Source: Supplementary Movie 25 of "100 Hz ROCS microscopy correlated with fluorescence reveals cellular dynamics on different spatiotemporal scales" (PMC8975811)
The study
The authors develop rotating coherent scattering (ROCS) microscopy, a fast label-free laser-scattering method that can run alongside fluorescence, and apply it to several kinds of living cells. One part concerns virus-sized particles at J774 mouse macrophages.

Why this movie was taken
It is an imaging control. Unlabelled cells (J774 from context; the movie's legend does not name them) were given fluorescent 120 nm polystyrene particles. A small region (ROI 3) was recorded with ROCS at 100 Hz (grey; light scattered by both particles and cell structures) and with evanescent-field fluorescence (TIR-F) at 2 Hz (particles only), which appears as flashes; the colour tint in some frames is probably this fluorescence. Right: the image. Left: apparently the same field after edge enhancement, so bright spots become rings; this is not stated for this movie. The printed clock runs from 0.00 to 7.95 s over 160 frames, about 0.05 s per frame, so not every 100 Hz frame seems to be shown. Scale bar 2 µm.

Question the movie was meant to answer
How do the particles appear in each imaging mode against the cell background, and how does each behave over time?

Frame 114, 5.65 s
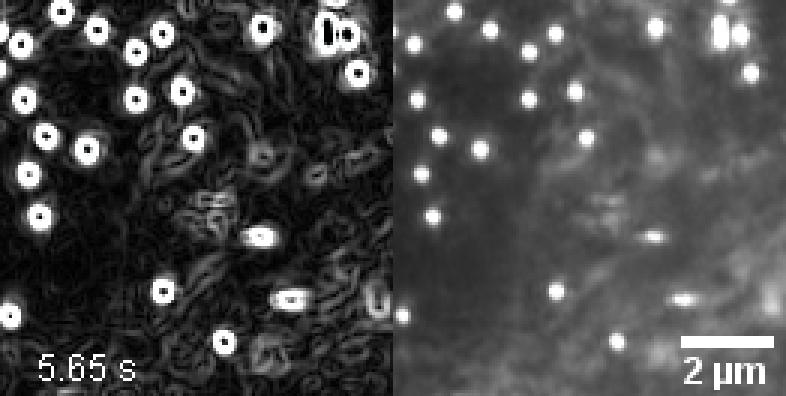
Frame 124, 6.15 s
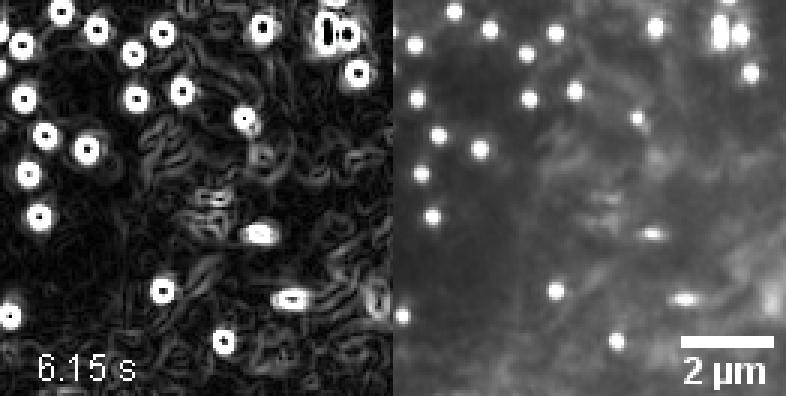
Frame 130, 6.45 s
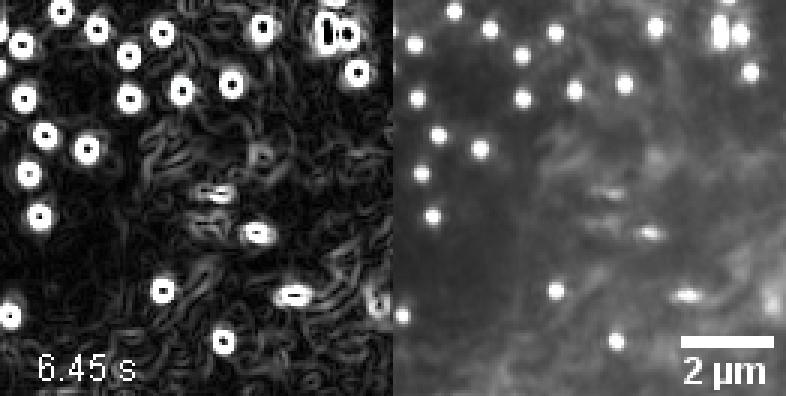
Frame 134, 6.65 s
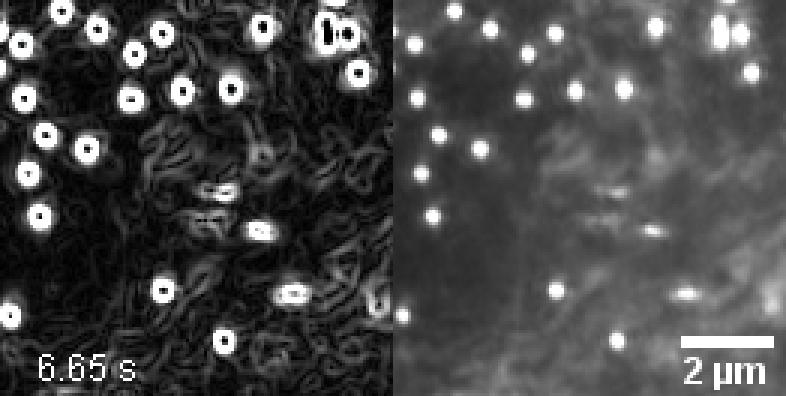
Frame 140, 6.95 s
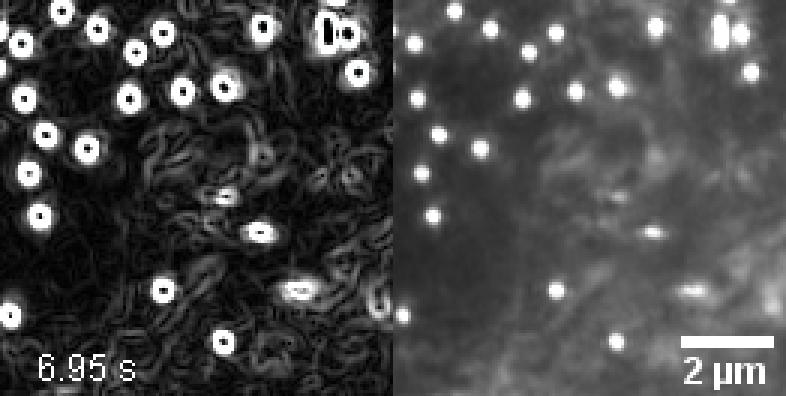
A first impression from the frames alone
One bead probably binds, releases and rebinds about 1.25 µm away, with different tether stiffness at each site. Seen: the bead slows at about 5.50 s and moves under 0.05 µm from 5.65 to 5.90 s. It is moving freely by 5.95 s, stops again by about 6.25 s, and is still there at 7.95 s. The shorter stay was the stiffer one; the longer stay (about 1.7 s) includes swings of 0.15-0.2 µm. Inference: a stiff contact need not be a lasting one. A bead pressed directly to a surface by a weak bond could be steady but short-lived, while one held by a flexible receptor or membrane tether could wander yet last. This would be reversible multi-site sampling by a virus-sized particle. Identity across 6.15-6.20 s rests on proximity, since no fluorescence exposure falls in that gap.

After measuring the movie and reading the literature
One bead sticks, lets go, sticks again
In one recording, one virus-sized plastic bead beside a macrophage was held almost motionless for about a third of a second, drifted off, and was held again about a micrometre away, where it jiggled several times more but stayed to the end; what held it was not tested.

What this movie cannot tell comes first: no cell-free glass, receptor-blocking or raw 100 Hz data were available, so what held the bead is untested. The finding is one bead, one completed stop and one unfinished stop, in one recording.

The behaviour itself is real. The bead arrives over weak cell-like scattering, halts from 5.65 to 5.90 s, moves away, and is held again from about 6.25 s to the end. In the first halt its position varies by 4-8 nm per axis, as little as firmly fixed neighbours; in the second by 35-73 nm. All 30 six-frame windows of the second stop in movie 22 are looser than the first, though they overlap. The mean squared displacement levels off by about 0.2 s, so the second stop is confinement rather than slow escape.

Identity was the first reader's main worry. Movie 22 is the same recording without colour and gives one candidate in each frame between the stops. Fig. 6f prints the authors' track for this region. By my hand alignment it runs through the first site, round the same detour, and ends at the second. It also joins a dim bead by a straight line, so linking is not perfect. One bead is about 95% likely.

Distances are uncertain: the scale bars of movies 22 and 25 disagree by about 29%, giving 1.06 or 1.38 um. The amplitude ratio is unaffected.

I favour ordinary reversible adhesion (about 55%) over a flexible cell tether (about 30%). Many beads in dark patches are firmly held (99 of 217 tracks), and one bead departed from such a patch. Evidence on the other side is not negligible: none of four dark sites checked showed a full stop-release-stop, dark does not prove cell-free, the target sites are not dark, and beads over brighter background are slightly looser. A loose bead in a dark patch supports me less than it first seemed, because two trackers disagreed on its spread and continuity.

That stiff contacts need not last rests on this single pair. Across the field, tracked beads are mostly stiff and lasting (median sd 7.6 nm), a count that favours survivors. My field-wide test of dwell against stiffness found no trend but was spoiled by detection dropouts.

The paper plots this path without discussing it. Desorption of similar beads from cells, and smaller vibration with stronger adhesion, are published. What remains is one measured example.

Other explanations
1) Cell-bound: firm contact at site 1, flexible cell tether (glycocalyx, membrane strand, thin protrusion) at site 2 (about 30%). For: both sites lie over weak cell-like signal, beads there are slightly looser, and the motion saturates. Against: no receptor or blocking data; loose holding also seen in one dark patch. 2) Trapping between cell and glass, or in a shallow surface well, without a bond (about 10%). For: the bead stays near the surface for many frames. Against: a 4-8 nm stop is too tight for a loose pocket. 3) Two different beads (about 5%): one candidate per frame and the printed track argue against; but the printed track also has a straight join to a dim bead, so the linking is not infallible. 4) Splice, drift or focus artefact (under 1%): neighbours stay fixed in the same frames, common motion is about 5-9 nm and no repeated frames were found.

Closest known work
Nearest: PMC8975811 (source, opened): same bead track plotted and same width-to-stiffness method; differs in not discussing release, second stop or different stiffness within one track. PMC10510712 (opened, passages): 40-200 nm carboxylated polystyrene beads on HEK cells, most desorb, and repeated desorption/adsorption between frames is named as possible; differs in about 15 s sampling and no stiffness. PMC5491521 (opened, passages): bacteria on glass, vibration amplitude falls as adhesion force rises and tethers detach and reattach; differs in that whole bacteria do not leave. PMC13507399 (opened, passages): HPV16 particles on heparin, firm and loose binding by residence time; differs in a purified surface and almost no lateral motion. PMC5047597 seen only as a search result. Left as new: one measured pair of stops of unequal stiffness in one bead's path.

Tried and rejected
Automatic stop detection over the whole field of movie 22 gave 52 'complete' stops and no detected dwell-stiffness correlation (Spearman 0.07, p=0.64; all events 0.15, p=0.14). This went against the first reader's trend, but I do not count it: of 4 sites checked by eye, 1 was a dropout of a bead that never left and 1 a shifting group. The loose dark-patch bead gave sd 93 nm over 88 frames with one tracker, but the second, tighter detector split it into sd 42 nm over 41 frames and 37 nm over 14 frames; I therefore claim only 'loose, about 40-90 nm', not one unbroken hold. The first tracker merged the target's approach into stop 1 and gave sd 79 nm; the second, also including some approach, gave 49 nm; the direct frames 114-119 value is used. Free diffusion as cause of stop 1 is rejected: about 0.8 um per 50 ms expected in water (my Stokes-Einstein estimate) versus nanometres seen.

